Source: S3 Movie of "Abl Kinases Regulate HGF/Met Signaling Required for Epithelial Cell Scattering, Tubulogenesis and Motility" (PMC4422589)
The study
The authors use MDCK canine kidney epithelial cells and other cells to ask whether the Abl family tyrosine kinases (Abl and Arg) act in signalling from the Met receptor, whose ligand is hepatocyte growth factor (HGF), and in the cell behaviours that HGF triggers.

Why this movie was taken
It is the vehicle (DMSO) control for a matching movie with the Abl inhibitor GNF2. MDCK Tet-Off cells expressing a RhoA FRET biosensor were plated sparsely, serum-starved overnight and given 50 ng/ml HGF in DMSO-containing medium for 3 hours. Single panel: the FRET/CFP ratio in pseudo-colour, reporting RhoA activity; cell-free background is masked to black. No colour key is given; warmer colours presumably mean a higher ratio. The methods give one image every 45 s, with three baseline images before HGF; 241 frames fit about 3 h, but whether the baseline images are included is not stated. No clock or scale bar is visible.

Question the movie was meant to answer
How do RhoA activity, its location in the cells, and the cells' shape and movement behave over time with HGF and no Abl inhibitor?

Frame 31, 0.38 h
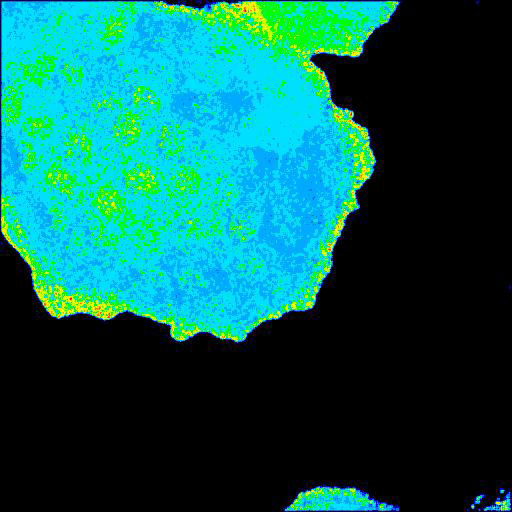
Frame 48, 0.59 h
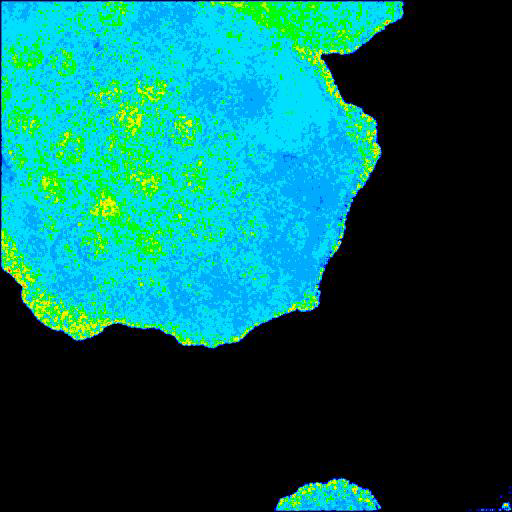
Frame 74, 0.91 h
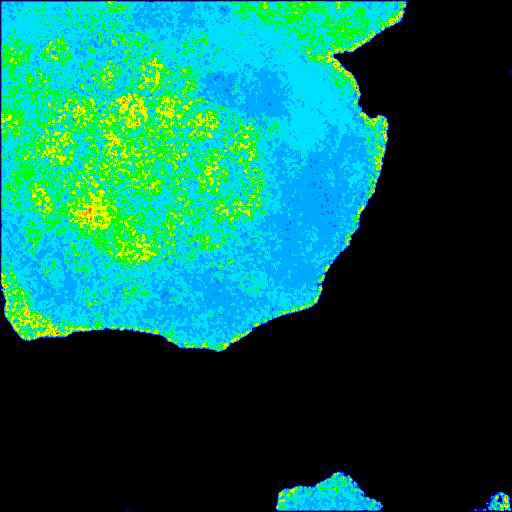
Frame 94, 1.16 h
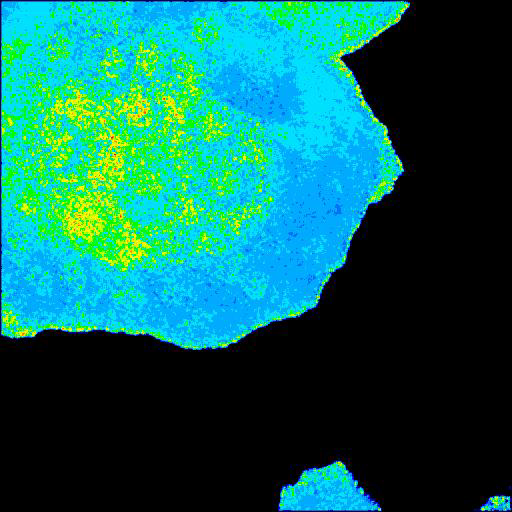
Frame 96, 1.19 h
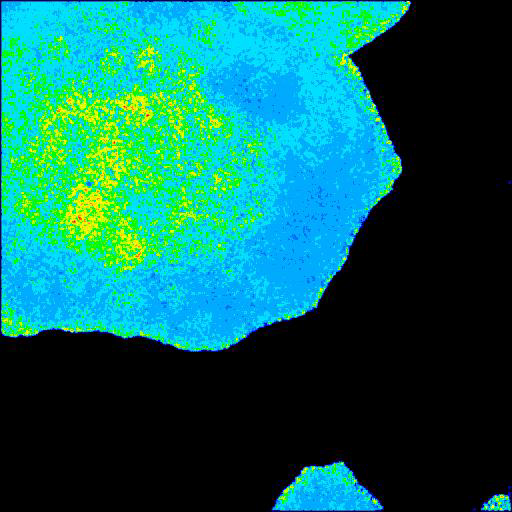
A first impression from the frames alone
A delayed RhoA-ratio rise confined to the central cells, with a fairly sharp outer limit. From about 15-20 min the central cells gain FRET/CFP ratio. By 0.9-1.6 h they form a high-ratio core inside a low-ratio belt, while the belt, the neighbour and the cell below stay flat or fall. Cells in the same medium therefore respond in opposite directions according to position, which argues against global sensor drift. The core starts after the edge response and peaks at about 1.5-2.3 h. Established: HGF-Met drives early Rac/Arp2/3 protrusion, and RhoA-ROCK sets myosin tension. Inference: position in the island (crowding, junctions, height) selects a second, contractile RhoA phase. According to the earlier notes, the matched GNF2 movie lacks this rise. Rounding, thickness or sensor level in central cells could mimic it.

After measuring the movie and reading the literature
Interior cells that spread show rising RhoA ratio
In one kidney-cell island given a growth factor, the RhoA sensor ratio rose slowly in interior cells and fell in nearby outer cells, and the rising area also spread to more than twice its size and looked dim in the sensor's own fluorescence, so cell thickness or sensor level may explain part of it.

What caused the rise is untested: there is no binding-dead sensor, raw CFP or YFP, cell height or HGF-free movie.

The pattern itself is there. On the paper's colour scale the S3 interior climbs from 1.06 to 1.34 by 1.6 h and eases to 1.24, while four of four comparison regions fall: right belt 0.98 to 0.86, lower belt 1.01 to about 0.95, neighbour 1.23 to about 1.06-1.10, lower cell 1.08 to 0.90. My field averages approximately match the published curves. Much of the belts' fall is a global step soon after HGF addition (frames 11-15). An interior rise repeats in the other HGF island (2 of 2), but the falling belt does not (1 of 2).

The first reader proposed that position, perhaps crowding, selects a contractile RhoA phase. In S3 the rising areas become less crowded. Following 33 nuclei, the 15 of 47 triangles with most ratio gain grow together 2.3-fold by frame 101, and the 15 with least gain 1.2-fold. The link persists with edge distance held constant (0.58), and distance also keeps weight (0.43). This is weaker than it looks: it is one island, resampling nuclei gives -0.19 to 0.98, and rising areas started slightly higher. S1 gives only 0.34, or 0.16 in the looser tracking, where the least-gain third also grew 1.65-fold. GNF2 tissue grows 1.07-fold with no rise. STI571 tissue grows 1.37-fold with about 4% gain, on 15 triangles, which speaks against geometry alone.

The printed FRET+YFP overlays raise a measurement concern. By eye, at 3 h the high-ratio core is dim in YFP and its nuclei lie far apart, whereas belt and lower cell are bright. Sensor-dim nuclei read high from the start, and late cells show a low perinuclear ring and high periphery. A ratio biased upward in thin, dim areas would look like this, a published hazard at thin cell edges. Against a fixed rule, one bright neighbour starts high. Real RhoA signalling stays possible: HGF induces p-MLC2 bundles that Abl and ROCK inhibitors remove, in other cells. HGF is reported to reduce tension build-up in MDCK islands.

The source paper already states a gradual intracellular rise and shows this field in S4 Fig. What remains is the core-belt split and its possible link to spreading, in one island. It is chiefly a caution: part of the inhibitor contrast may follow spreading.

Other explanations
1. Position or crowding selects a contractile RhoA phase (first reader). For: edge distance correlates with gain in S3 (0.65; 0.43 with area held constant). Against: rising areas become less crowded; S1 partial rho for distance is 0.17. Contractility is untested in these fields. About 15%.
2. True HGF-Abl-RhoA activation in interior cells, spreading a companion effect. For: loss with both inhibitors, little gain in STI571 despite spreading, p-MLC2 bundles. Against: high ratio over sensor-dim nuclei, low ratio in bright cells. About 25%; not excluded.
3. Rounding or taller core cells. Against: nuclei move apart and YFP looks dimmer. Under 5%; height not measured.
4. Bleaching or uneven background acting on a dim core. For: FRET/CFP after background subtraction; the Methods mention no bleed-through or bleaching correction, deferring details to a reference I did not open. Against: dim GNF2 areas do not rise. Overlaps with the thinning bias.
5. Focus. The step at frames 11-15 is global and may be focus or HGF addition; the later core rise is gradual and local. About 5%.

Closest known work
Nearest: PMC4422589 (source, opened): same interior rise and its loss with Abl inhibitors. Left as new: only the core-versus-belt split over time and its link to local spreading, in one island.
PMC8418531 (opened, passages): noise and background subtraction create false ratio gradients where cells are thin; shown at cell edges, not in island interiors.
PMC5379206 (opened, passages): HGF reduces tension build-up in MDCK islands, with a distinct central core at about 2 h in migration maps; traction and tension, no RhoA sensor.
PMC2603592 (opened, passages): RhoA FRET in single HeLa cells after EGF, falling less in migratory cells, with ring-like high-ratio zones; other cell and ligand.
PMC4766498 (not opened, abstract opening only): RhoA at fibroblast edges.

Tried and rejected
Hue-based colour reading gave no output, replaced by the 16-step table. First linking of nuclei kept 11 tracks in S3 and 6 in S1 and crashed (S3 rho 0.50, p 0.25, 7 triangles); replaced by template tracking, then a forward-backward check. The small p values of a check (S3 rho 0.69, p 2e-9) are not relied on, because triangles share nuclei. Raw YFP/CFP could not be measured. Crowding and rounding of the core disfavoured. Uniform drift rejected, since regions diverge. Physical scale not used: S4's 15 um bar looks small for MDCK nuclei.

